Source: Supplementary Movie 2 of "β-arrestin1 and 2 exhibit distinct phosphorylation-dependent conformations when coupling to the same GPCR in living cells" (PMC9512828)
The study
The authors compare how β-arrestin1 and β-arrestin2 couple to the same receptor, PTH1R, in living HEK293-derived cells. They use normal arrestins, mutants lacking the finger loop (dFLR, a part that can insert into the receptor's intracellular cavity), and cells without the kinases GRK2, 3, 5 and 6.

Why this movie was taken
It is one of six live-cell confocal movies of arrestin and receptor location with the agonist PTH(1-34), 100 nM in the matching still images. Blue is PTH1R-CFP, green is β-arrestin-YFP, and red is Rab5-mCherry, an early endosome marker. The caption does not name the condition; from the file order it is probably β-arrestin1-dFLR in β-arrestin1/2 double knockout cells, but this is unsure. Single merged panel; printed clock 0 to 780 s, 27 frames, so about 30 s apart. The moment of agonist addition is not stated. Scale bar 10 µm.

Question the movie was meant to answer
Does the location of the arrestin, the receptor or the endosome marker change over time with agonist, and if so where and when?

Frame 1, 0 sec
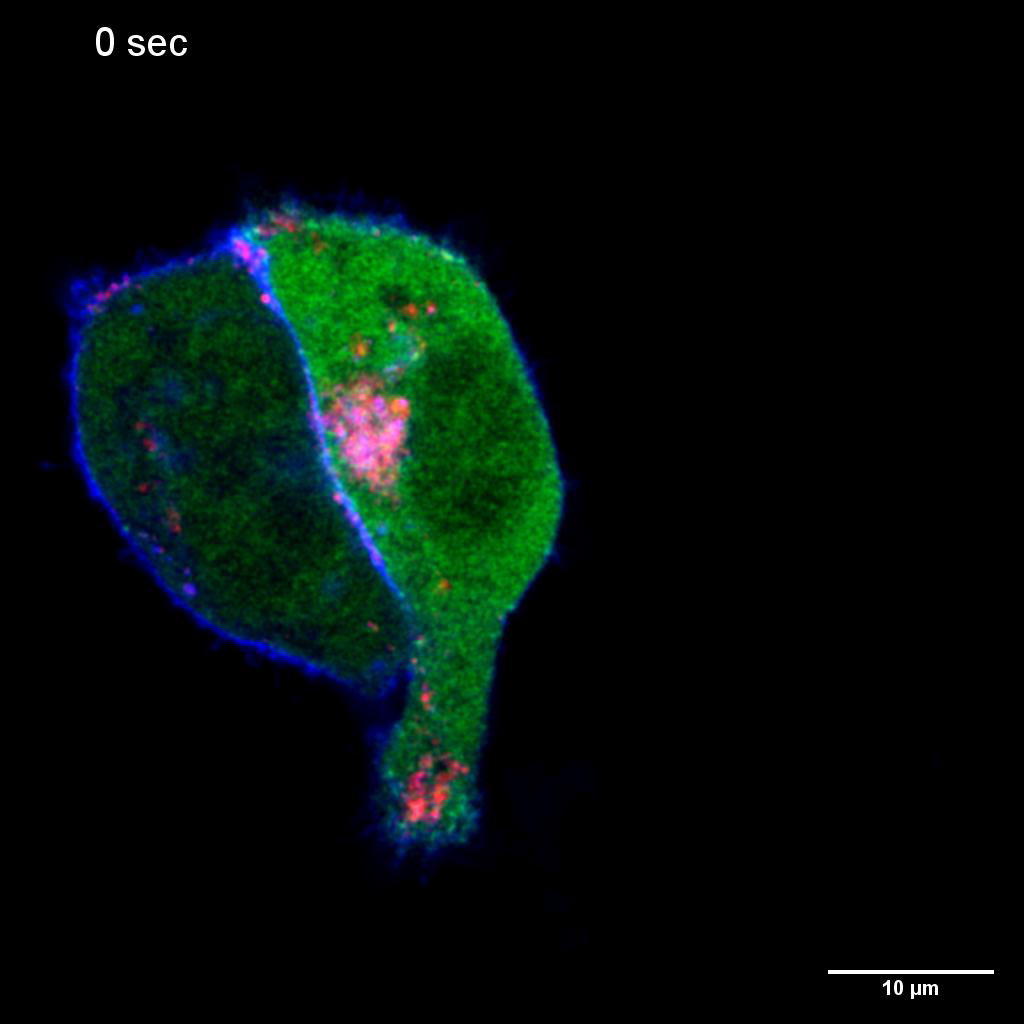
PTH1R is a class B GPCR that sits in the plasma membrane and signals mainly through Gs when PTH binds. In the usual scheme, GRKs then phosphorylate its C-tail, β-arrestin moves from the cytosol to the receptor, and the pair enters clathrin-coated pits and then Rab5-positive early endosomes. Arrestin can hold the phosphorylated tail alone or also push its finger loop into the receptor's cavity. If this is the dFLR mutant, the movie tests whether tail binding is enough for recruitment and trafficking.

At clock 0 the system looks mostly unengaged. Two touching cells carry PTH1R-CFP along their surfaces and fine protrusions, most strongly in the arrestin-poor cell. Its neighbour expresses much more β-arrestin-YFP, which is spread through the cytosol and dimmer in the nucleus, with only slight enrichment at a few places on the upper membrane. Rab5 endosomes gather beside that nucleus and at the tip of the cell's extension. The perinuclear group also contains receptor signal, probably from constitutive uptake or newly made receptor in nearby Golgi, although earlier agonist exposure cannot be excluded because the time of addition is unknown. Response would appear as arrestin leaving the cytosol for the membrane, then for endosomes.

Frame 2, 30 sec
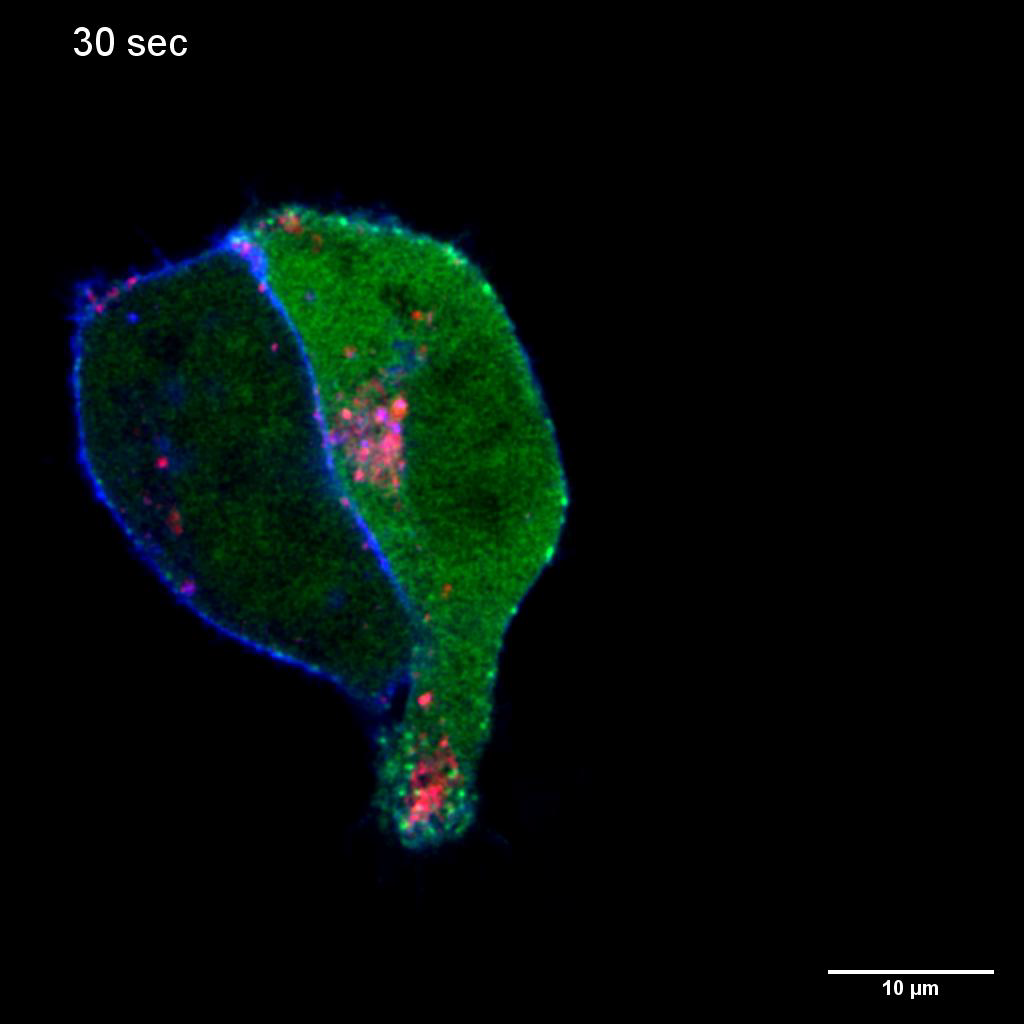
Β-arrestin has begun moving from the cytosol to the plasma membrane in both cells, so PTH1R has probably been activated and phosphorylated by now. In the arrestin-rich cell, β-arrestin-YFP forms discrete spots along the free surface, where it was only faintly enriched at clock 0, and many more spots cover the tip of the extension, where the optical section probably grazes the membrane. The arrestin-poor cell responds too: fine arrestin spots line its receptor-rich lower edge, and its nucleus, level with the cytosol at clock 0, is now about 1.4 times brighter than it. Arrestin has therefore already started to leave this cytosol, and a small pool is drawn down quickly when receptor is plentiful. The spotted pattern suggests receptor-arrestin complexes gathering in clathrin-coated pits, although no clathrin marker is present to confirm this.

Most of the arrestin-rich cell's arrestin is still cytosolic at this early time. The new spots are largely separate from Rab5 endosomes, and PTH1R still lines the surface, so this looks like recruitment before endosomal delivery. The perinuclear endosome group looks sparser, but vesicle movement or a small focus shift could explain that. If this is dFLR, the finger loop is not needed for this first step.

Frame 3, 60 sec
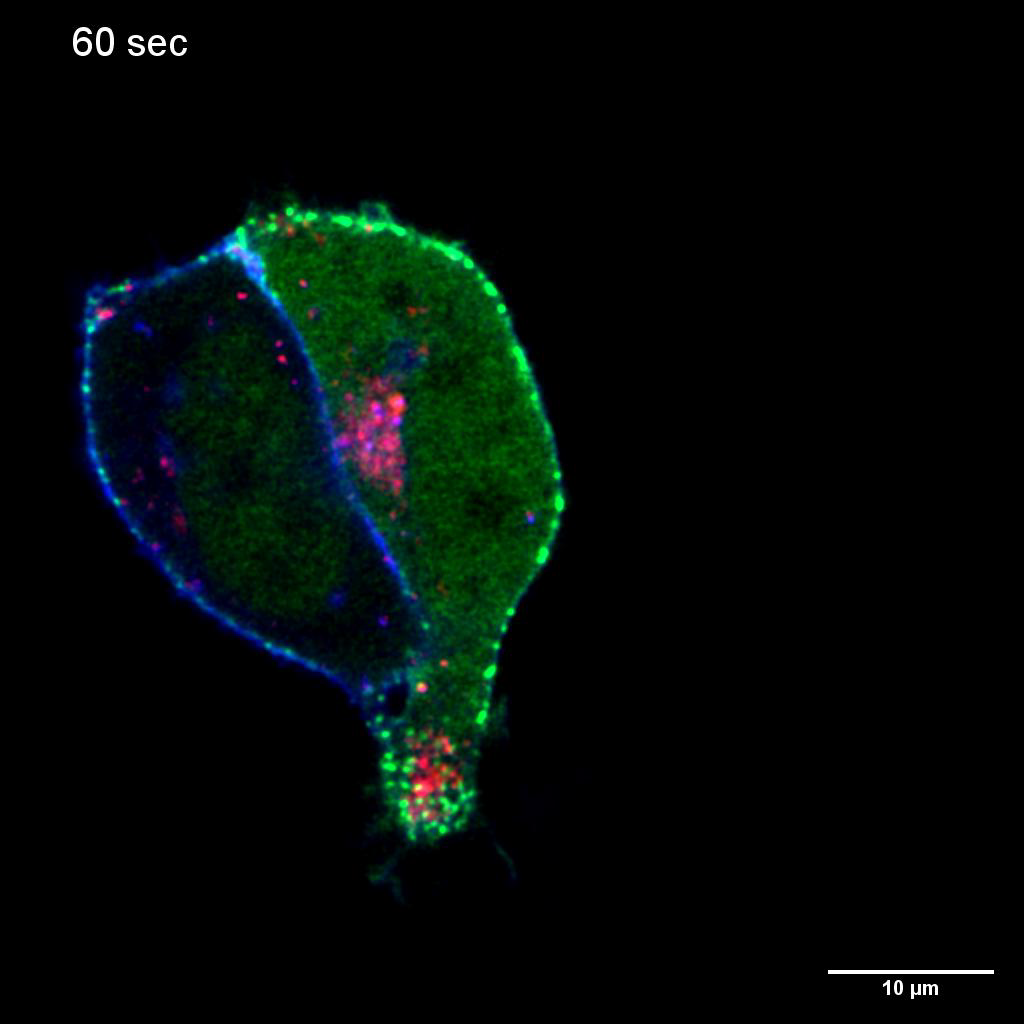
Recruitment is now strong in both cells, with β-arrestin leaving the cytosol for the plasma membrane. In the arrestin-rich cell, the surface spots have brightened and merged into a nearly continuous beaded line, while the cytosol has dimmed to about half its starting level and is now no brighter than the nucleus. Active receptor is therefore abundant enough to draw down even this large pool.

In the arrestin-poor cell, spots are now distinct along the receptor-rich free edge, and the cytosol is so depleted that the nucleus stands out clearly. Nuclear arrestin probably drains more slowly because it must first cross the nuclear pores. A sizeable nuclear pool fits β-arrestin1, since β-arrestin2 is actively exported, but does not prove it.

The cell contact remains receptor-rich with little arrestin except near its ends, perhaps because PTH reaches it slowly. One receptor-positive Rab5 spot beneath the upper membrane touches the arrestin line, but Rab5 endosomes elsewhere show no clear arrestin gain, so the response is still mainly at the surface.

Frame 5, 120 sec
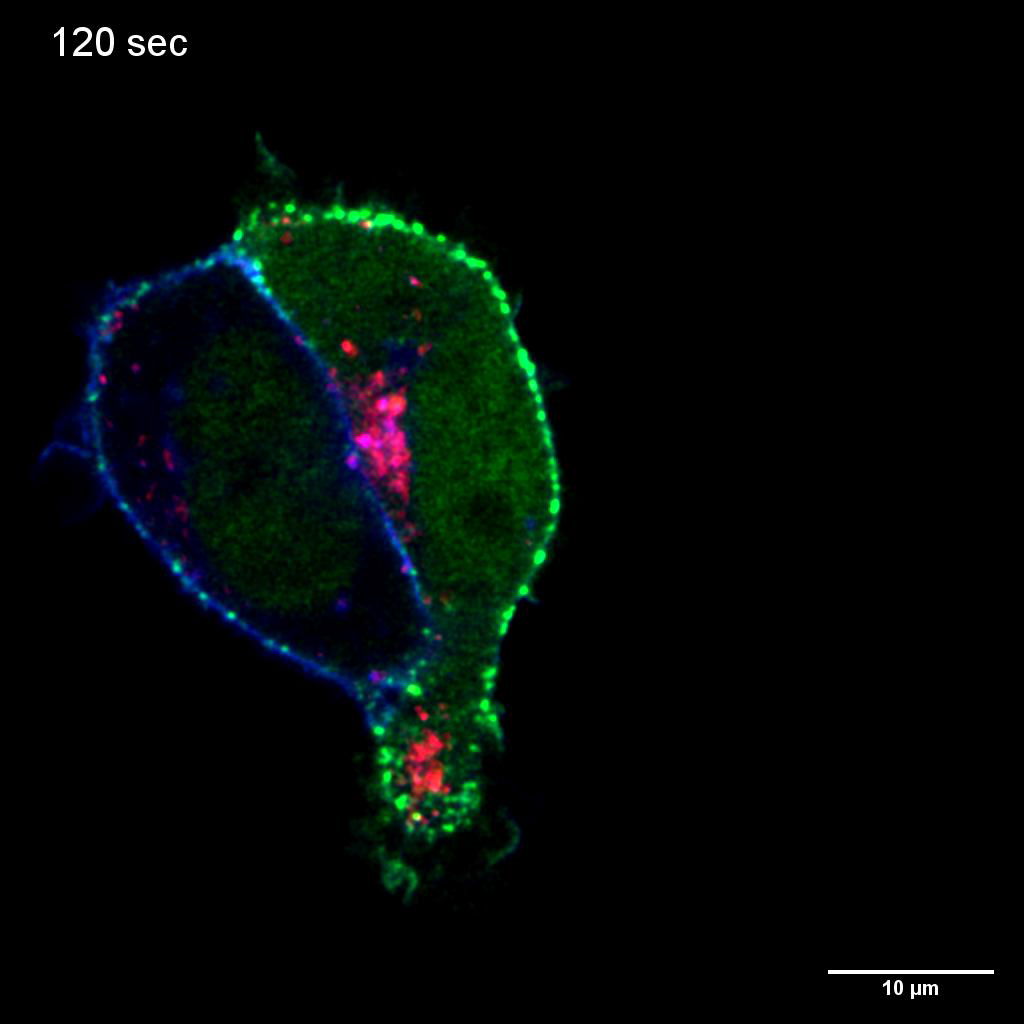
Β-arrestin is still moving to the plasma membrane, and the bound pool is now gathering into coarser clusters. In the arrestin-rich cell the cytosol has dimmed again to about a third of its starting level. Its nucleus, dimmer than the cytosol at clock 0, is now about 1.4 times brighter than it, as the arrestin-poor cell's was earlier. This supports fast cytosolic depletion with slower nuclear drainage.

Along both free surfaces arrestin now forms distinct bright beads. At the extension tip, the many fine spots have given way to fewer, larger ones. Complexes are probably collecting in shared clathrin-coated pits, though a small focus shift at the tip could contribute. Fine protrusions also carry arrestin, so recruitment is not confined to the cell body. The arrestin-poor cell has begun to push out a thin receptor-lined bleb.

Arrestin still largely avoids Rab5 endosomes: the perinuclear group shows Rab5 with receptor but no clear arrestin. At the crowded tip, overlaps are no commoner than chance would give. A receptor-positive Rab5 spot stays against the upper membrane's arrestin line, which could be early delivery or simply an endosome too close to a bead to resolve. Recruitment is thus well ahead of any endosomal transfer.

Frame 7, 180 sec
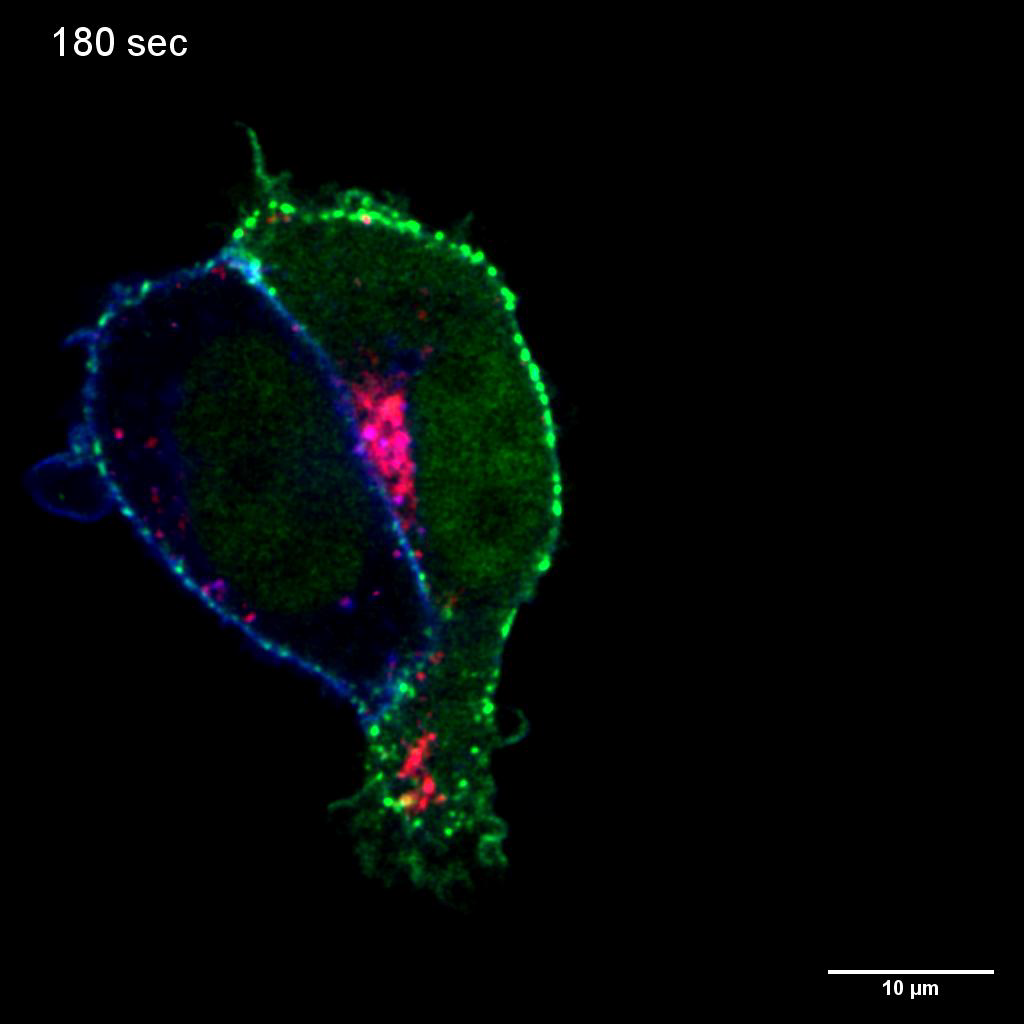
Recruitment is levelling off at the free surfaces: arrestin along the arrestin-rich cell's edge has changed little since about 90 s, while the remaining cytosolic pool still drains. In that cell the cytosol has dimmed by another fifth since 120 s, and its nucleus is now about 1.6 times brighter than it. Both nuclei have faded slightly, which could be arrestin leaving to bind receptor, but over this interval the fading is too small to separate from bleaching. Beads now reach along the lower part of the cell contact, which fits delayed PTH access there.

Delivery to endosomes is not yet evident. Arrestin and Rab5 touch at a few places near the extension tip, but about as often as crowding alone would produce. In the arrestin-poor cell, receptor and Rab5 share a structure just beneath the membrane without visible arrestin, and the perinuclear group still lacks clear arrestin.

The extension has broadened since 60 s, and arrestin-bearing protrusions have spread at its tip and along the upper edge, so the surface is active, though a section nearer the attached membrane would also look wider. The neighbour's receptor-lined bleb carries little arrestin, perhaps because it has few clathrin pits.

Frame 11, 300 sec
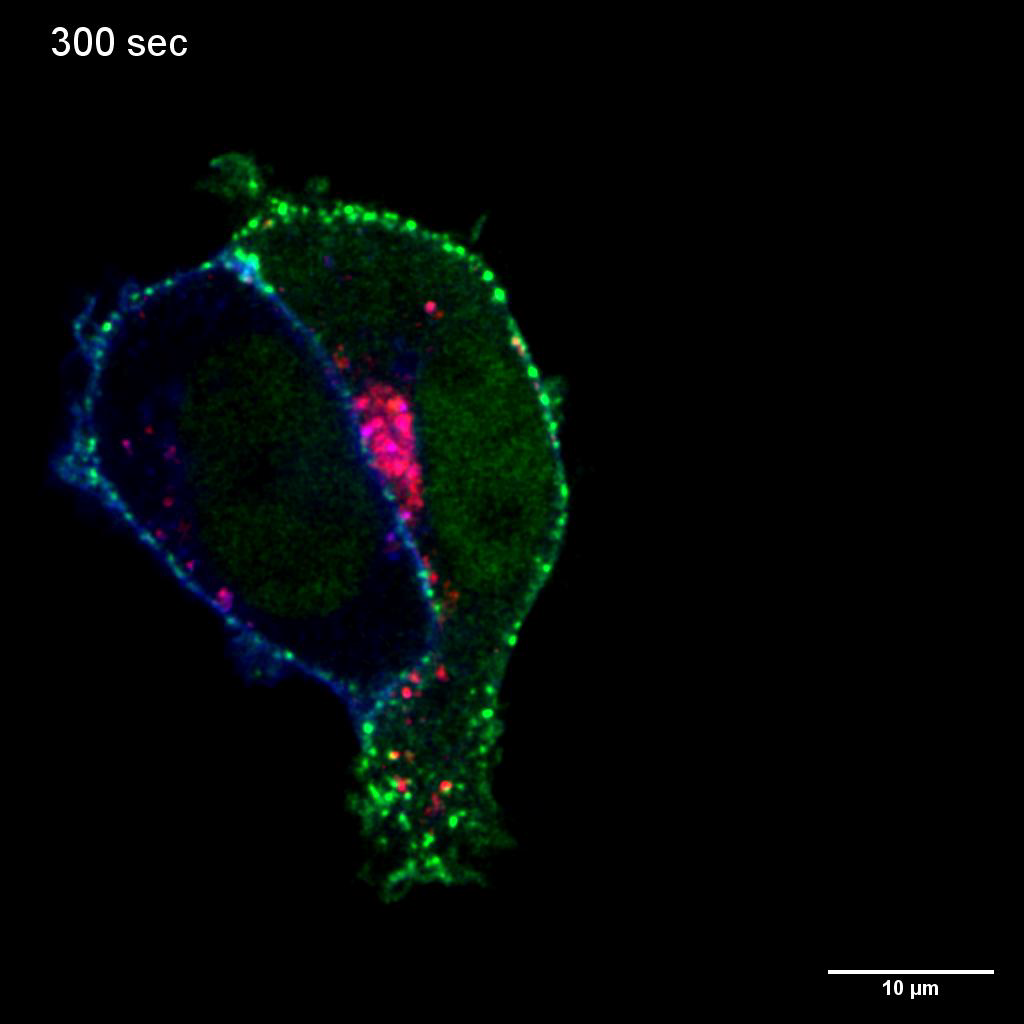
The arrestin response has settled into a near-plateau: β-arrestin stays in beads at the plasma membrane of both cells, while the arrestin-rich cell's nucleus now stands at about twice its cytosol. Arrestin is probably exchanging between complexes and cytosol, though a still-bright bead line cannot show turnover.

The main change is in the Rab5 endosomes of the extension. The elongated group at its tip breaks up into rounder endosomes, some nearer the cell contact, and about two thirds of its Rab5 signal disappears from the tip between 180 and 300 s, while the perinuclear group holds steady. Endosomes are probably leaving for the neck and cell body, although some may have left the focal plane.

Transfer of arrestin to endosomes remains unproven, since overlap in the extension comes and goes and is now limited to a few small spots. From about 210 to 240 s a Rab5 endosome also appears beneath the arrestin-rich cell's outer edge, and it becomes receptor-positive and overlaps beads there, but at this distance membrane and endosome arrestin cannot be separated. The receptor-Rab5 structure beneath the neighbour's membrane persists without visible arrestin, which fits constitutive uptake or arrestin release before arrival.

The neighbour's bleb has retracted into a crumpled, receptor-rich patch with arrestin spots at its base, probably as actomyosin re-formed beneath it.

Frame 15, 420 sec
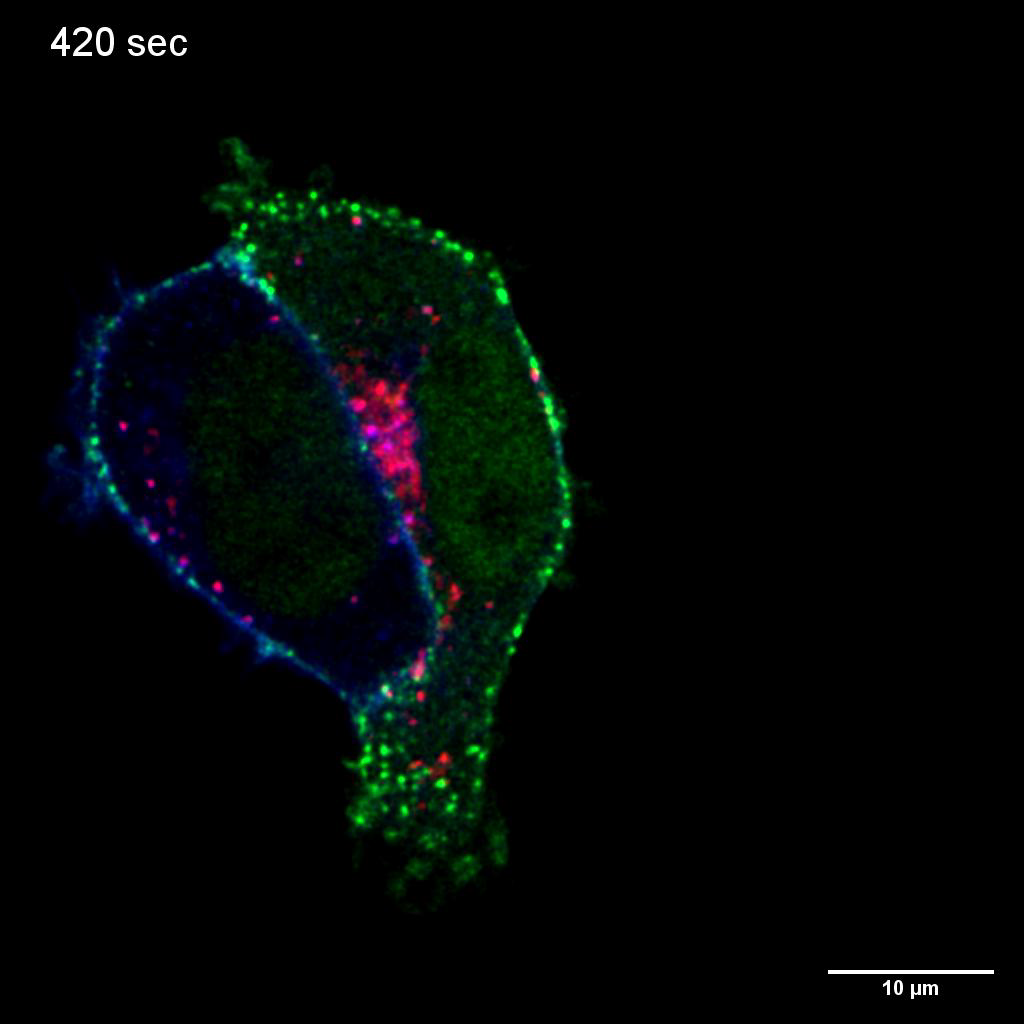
The β-arrestin plateau is holding at the plasma membrane, while receptor-containing Rab5 endosomes without visible arrestin are becoming easier to find than at 300 s. In the arrestin-poor cell, a string of small endosomes carrying both Rab5 and PTH1R now lies just inside the free edge, with more between it and the nucleus. In the arrestin-rich cell, a few similar ones appear beneath the upper membrane. This favours receptor entering endosomes after arrestin has let go, as expected if arrestin binds weakly, but constitutive uptake or arrestin too dim to detect would look the same.

One endosome is an exception. The Rab5-receptor endosome beneath the arrestin-rich cell's outer edge overlaps strongly with arrestin at 330 to 360 s, and the arrestin at its centre then drops by about half by 420 s while Rab5 and receptor remain. Arrestin may be leaving a newly delivered endosome, or the endosome may only have slid from beneath one bead to between two.

Arrestin beads persist on both free surfaces, so most visible complexes are still at or very near the membrane. In the extension, arrestin-Rab5 overlap flickers, reaching about half of the few endosomes at 390 s and fewer at 420 s. Pale spots at the lower end of the contact combine all three markers, but membrane, pits and endosomes crowd together there. The extension's outer tip has faded, probably through focus rather than arrestin dissociation, since beads nearby remain bright.

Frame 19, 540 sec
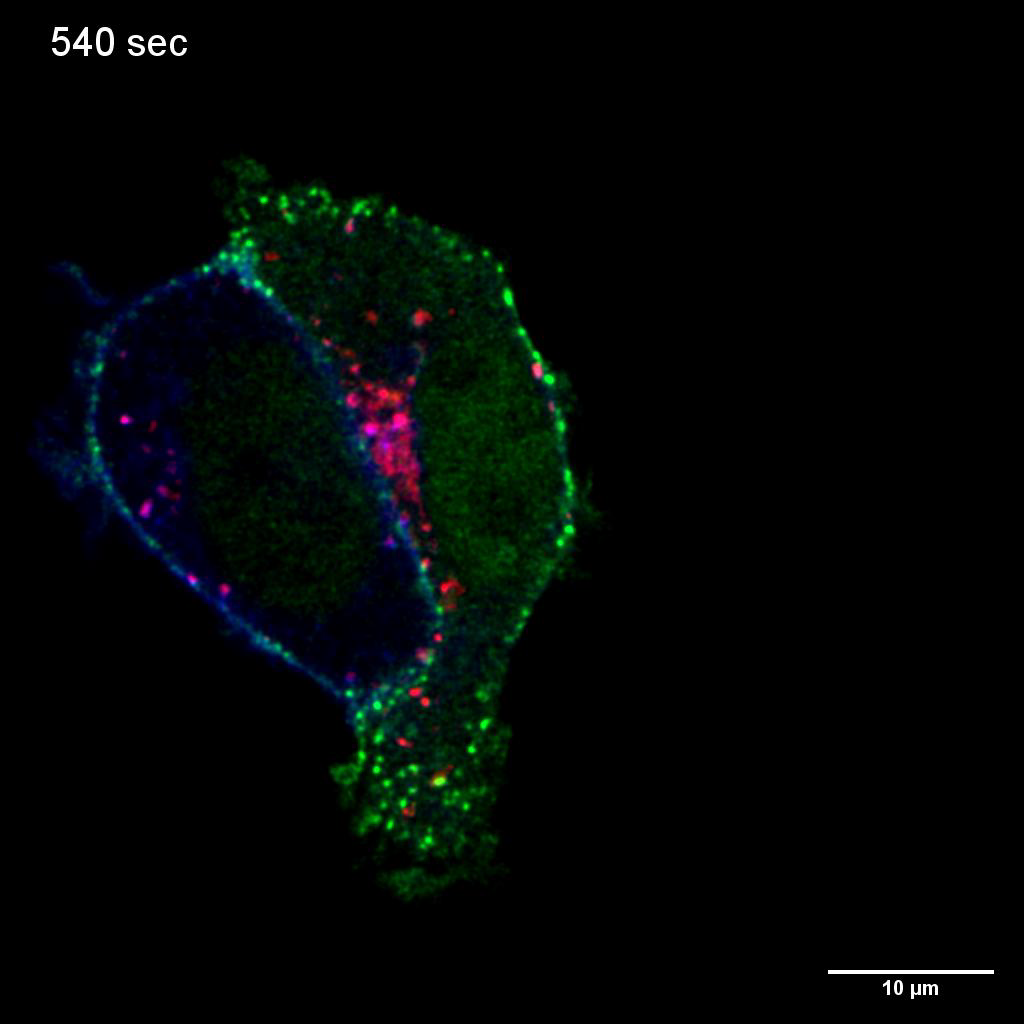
The β-arrestin response remains a surface plateau, with only weak and brief signs of arrestin following receptor inward. Beads have thinned along parts of the arrestin-rich cell's upper and lower free edges, but the cytosol does not brighten. Local membrane reshaping, a focus change or bleaching therefore explains this at least as well as arrestin release.

In the arrestin-poor cell, the string of receptor-positive Rab5 endosomes along the free edge has thinned to about two, while the looser inner group, already present at 420 s, persists. One receptor-rich endosome probably shifts inward from the string to just under 2 µm from the membrane. It would fit slow transport, but the frames are too far apart to prove identity. These endosomes lack visible arrestin, which fits its release before or soon after uptake.

In the arrestin-rich cell, an interior endosome with Rab5 and receptor, well away from the surface, carries a faint arrestin spot at 450 to 510 s that has largely gone by 540 s. It is far weaker than the surface beads, but membrane overlap cannot explain it, so a little arrestin may reach endosomes and leave within about a minute. The receptor-positive Rab5 endosome at the outer bead line stays docked there throughout. In the extension, a lone arrestin-Rab5 overlap remains inconclusive. The tip is again spotted with arrestin, supporting a focus change earlier, and the neighbour extends a receptor-rich, arrestin-poor protrusion.

